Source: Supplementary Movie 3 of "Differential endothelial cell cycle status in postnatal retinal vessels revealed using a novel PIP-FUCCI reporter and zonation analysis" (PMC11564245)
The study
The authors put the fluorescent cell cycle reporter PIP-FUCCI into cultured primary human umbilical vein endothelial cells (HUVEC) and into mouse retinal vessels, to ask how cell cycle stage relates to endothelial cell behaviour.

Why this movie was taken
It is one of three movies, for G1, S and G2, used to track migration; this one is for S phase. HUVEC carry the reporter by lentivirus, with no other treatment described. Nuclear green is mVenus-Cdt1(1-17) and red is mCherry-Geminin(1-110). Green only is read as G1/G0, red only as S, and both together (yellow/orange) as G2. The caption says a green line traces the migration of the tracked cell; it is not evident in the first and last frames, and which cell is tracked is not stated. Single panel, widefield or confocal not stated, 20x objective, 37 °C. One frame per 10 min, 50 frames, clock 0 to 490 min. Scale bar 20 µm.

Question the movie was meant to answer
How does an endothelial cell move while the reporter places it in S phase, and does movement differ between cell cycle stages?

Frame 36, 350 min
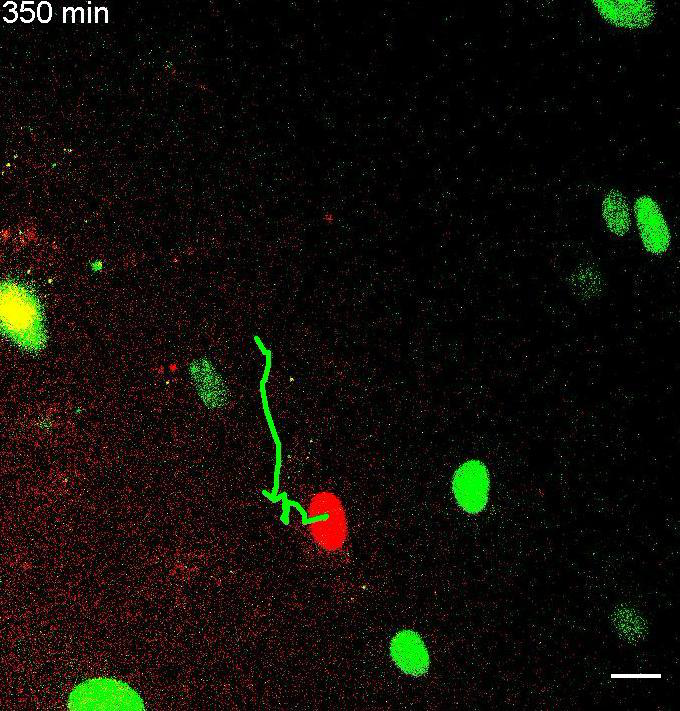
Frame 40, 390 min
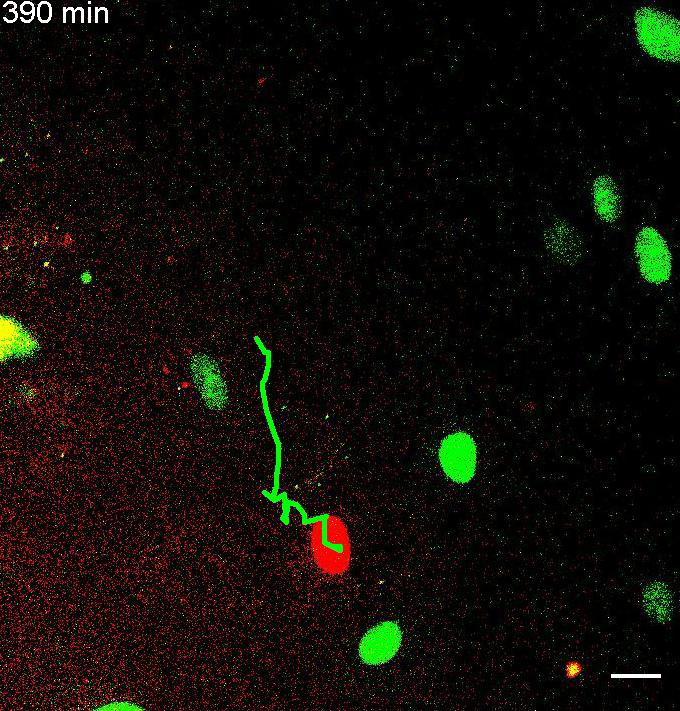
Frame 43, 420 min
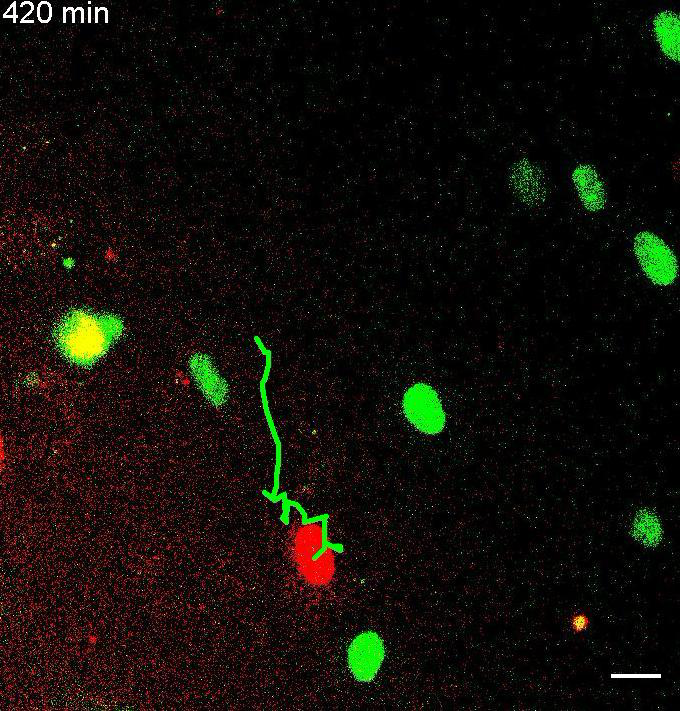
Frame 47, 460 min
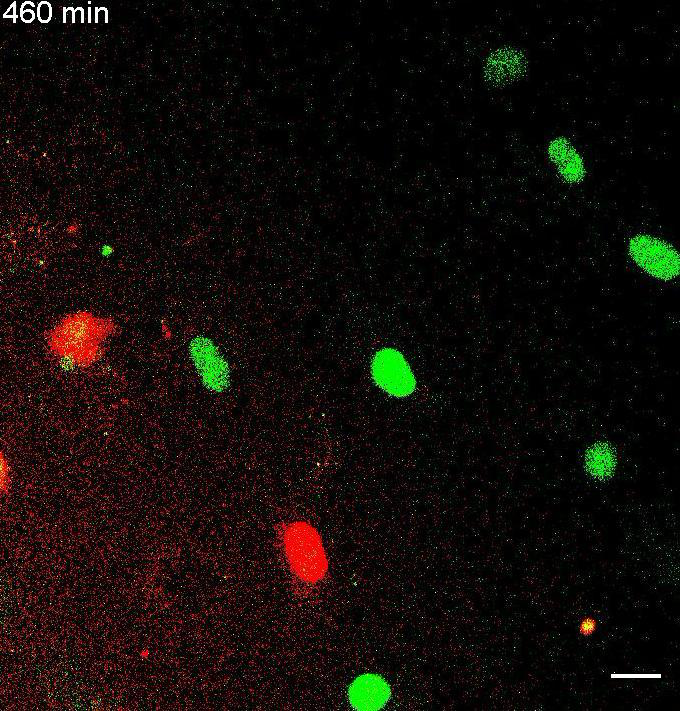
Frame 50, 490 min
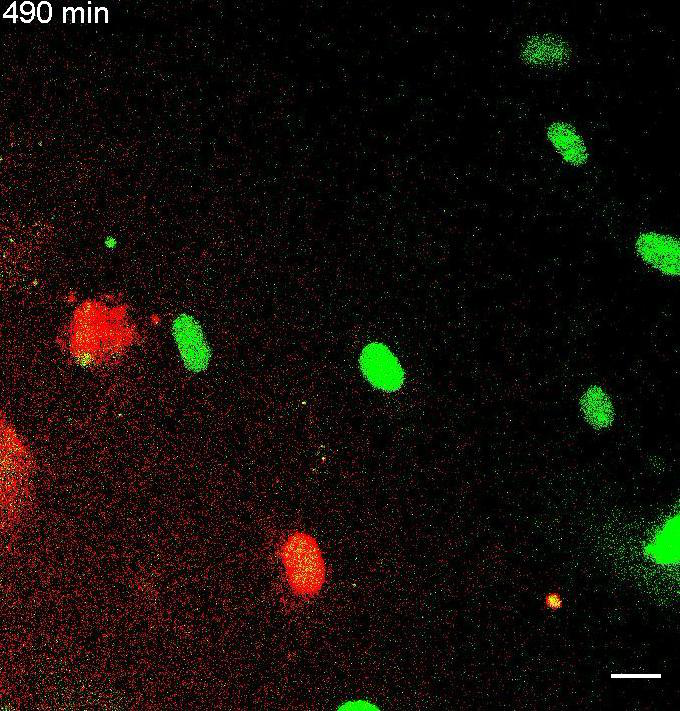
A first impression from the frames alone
MVenus disappears while mCherry persists: acidified or engulfed cell rather than a cycle transition. Frames: the body is strongly double-positive to 420 min, when it is compact with an mVenus-only lobe. By 430 min most mVenus is gone, while mCherry stays and spreads into a growing ragged patch; a small mVenus spot survives at its margin. Known: mVenus is much more sensitive to low pH than mCherry, so acidification can switch off mVenus and spare mCherry. Inference: the body may be a dying cell, perhaps taken up by a neighbour and acidified, which would make a false S-phase colour. Alternatives are PCNA-coupled Cdt1 destruction after DNA damage in G2, renewed replication without mitosis, or late S entry by a cell that already had Geminin. The ragged outline favours death or engulfment.

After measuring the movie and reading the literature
One odd cell abruptly turns yellow to red
In one object in one movie, a jerky body carrying both cell cycle colours loses most of its green signal within one 10-minute frame while its red signal stays and then grows into a ragged patch; it looks more like a dying cell than a normally cycling one, but no test of death was made.

No marker of death, acidity or replication is present, so the cause of this event cannot be tested here. What follows concerns one object in one movie.

In this reporter a normal endothelial cell goes green (G1), red (S), yellow (G2), then divides into green daughters. At the left edge, one object seems to run backwards, from yellow to red without dividing.

The colour change is seen in the pixels. Green falls from 607k to 214k between 420 and 430 min and by about 84% at the end. Red is unchanged at the switch (332k, 339k) and reaches 636k as the patch doubles in area. A neighbouring green nucleus does not dim, so bleaching and display changes are unlikely.

Two details need correction. The small 'surviving' green spot is a particle followed since frame 36; it is outside the patch at frame 44 and against it from frame 45, though it brightens there. And the body lacks the layout of a G2 nucleus: its green outline is larger than its red one. It arrives with green fragments, jumps and changes shape.

Mitosis is the obvious comparison, because nuclear breakdown also gives a large ragged red-looking patch, and in one case the green/red ratio drops as sharply. But in 3 of 3 mitoses total green is largely kept and red is gone within 20-40 min; here the opposite holds for 60 min. The other three movies, sampled, show 0 similar events.

My best reading, about 45%, is a dying or rounded cell that abruptly swells, ruptures or settles. Against it, red keeps rising, the patch sharpens and stays in place, and the two proteins are similar in size. Loss speed does not help: normal G1/S green loss in the tracked cell also takes one frame. A living cell destroying Cdt1(1-17) (22%) and two separate objects (16%; 48 px shift and a blurred frame) remain open. Engulfment and acidification, known to give this colour change with a tandem probe, fit poorly with such fast loss in so large a body followed by expansion.

The paper does not discuss it, though Supplementary Fig. 1A shows the patch at 450 min. The practical point is narrow: by colour alone this one object would be called S phase, and its shape and history give reason for doubt.

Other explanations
1) PCNA-coupled destruction of Cdt1(1-17) in a living cell (re-spreading and replicating, or damaged in G2), about 22%. For: large green loss with rising red and a patch that stays attached; normal G1/S loss in the tracked cell also takes one frame (smoothed peak green 245 to 26, frames 1 to 2), so speed does not separate the two. Against: non-nuclear layout, jumps, ragged outline. Untested: no PCNA or damage marker.
2) Two objects, a floating double-positive body leaving focus and a red cell arriving, about 16%. For: 48 px shift, blurred frame 44, another diffuse red object entering at the left edge from frame 42. Against: red totals match across the switch (332k, 339k), the frame 44 blob is still mixed in colour, and the segmentation of frames 44-47 finds no other saturated green body near it.
3) Engulfment or acidification, about 10%. For: mCherry outlasts GFP signal in acidic phagosomes. Against: -65% in 10 min for a body of about 20 um, then red area doubles; no labelled nucleus overlaps it, but an unlabelled engulfing cell could not be seen.
4) Mitosis or failed mitosis, about 7%. For: at nuclear breakdown signals also spread into a large ragged red-looking patch; in Movie 2 mitosis A the green/red ratio falls 0.51 to 0.17 and peak green 226 to 82 in one frame, so the yellow-to-red look alone is not unusual. Against: in 3 of 3 mitoses total green changes only -26 to +8%, red total rises 1.6-2.3 fold at once and is gone within 20-40 min; here total green falls 65% then 84%, red is flat at the switch and lasts 60 min.
5) Bleaching, gain or display fault: not supported.

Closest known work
Nearest, opened in passages: PMC11024195, epHero, mCherry-eGFP in apoptotic cells: green quenched in acidic phagosomes, protease-resistant mCherry persists. Same: green lost and red kept in material from dead cells. Differs: not a cycle reporter, known phagocytes, pH controls. Left as new: only one unproven example of the same colour change in a PIP-FUCCI endothelial cell, where it would read as S phase.
PMC8720079 (opened, passages): membrane permeabilisation and efflux in secondary necrosis; does not show selective loss of one fluorescent protein.
PMC12580303 (opened, passages): guide to cycle reporters; discusses misclassification under stress; passages returned do not describe dying cells.
PMC3460910 (abstract only): Cdt1 destroyed on PCNA in S phase and after UV.
PMC6304118 (abstract only): FUCCI scoring of cytotoxic compounds.
PMC6342071, the original PIP-FUCCI paper, could not be opened; whether it describes this is unknown.

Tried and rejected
Bleaching, gain or repeated frames: neighbours and frame differences steady. Normal mitosis: 3 of 3 measured end the other way, although the ratio drop at breakdown is similar in one. 'Surviving spot': a particle traceable since at least frame 36, though it brightens later. Speed of green loss as a sign of death: dropped, because normal G1/S loss in the tracked cell is equally fast. Residual green as pure crosstalk: not fully supported. First two scripts failed on an import. Automatic tracking lost the body at frames 43-44 because of its jump; those frames rely on fixed-position measurement. The second diffuse red object at the left edge was not followed because it is cut by the frame.

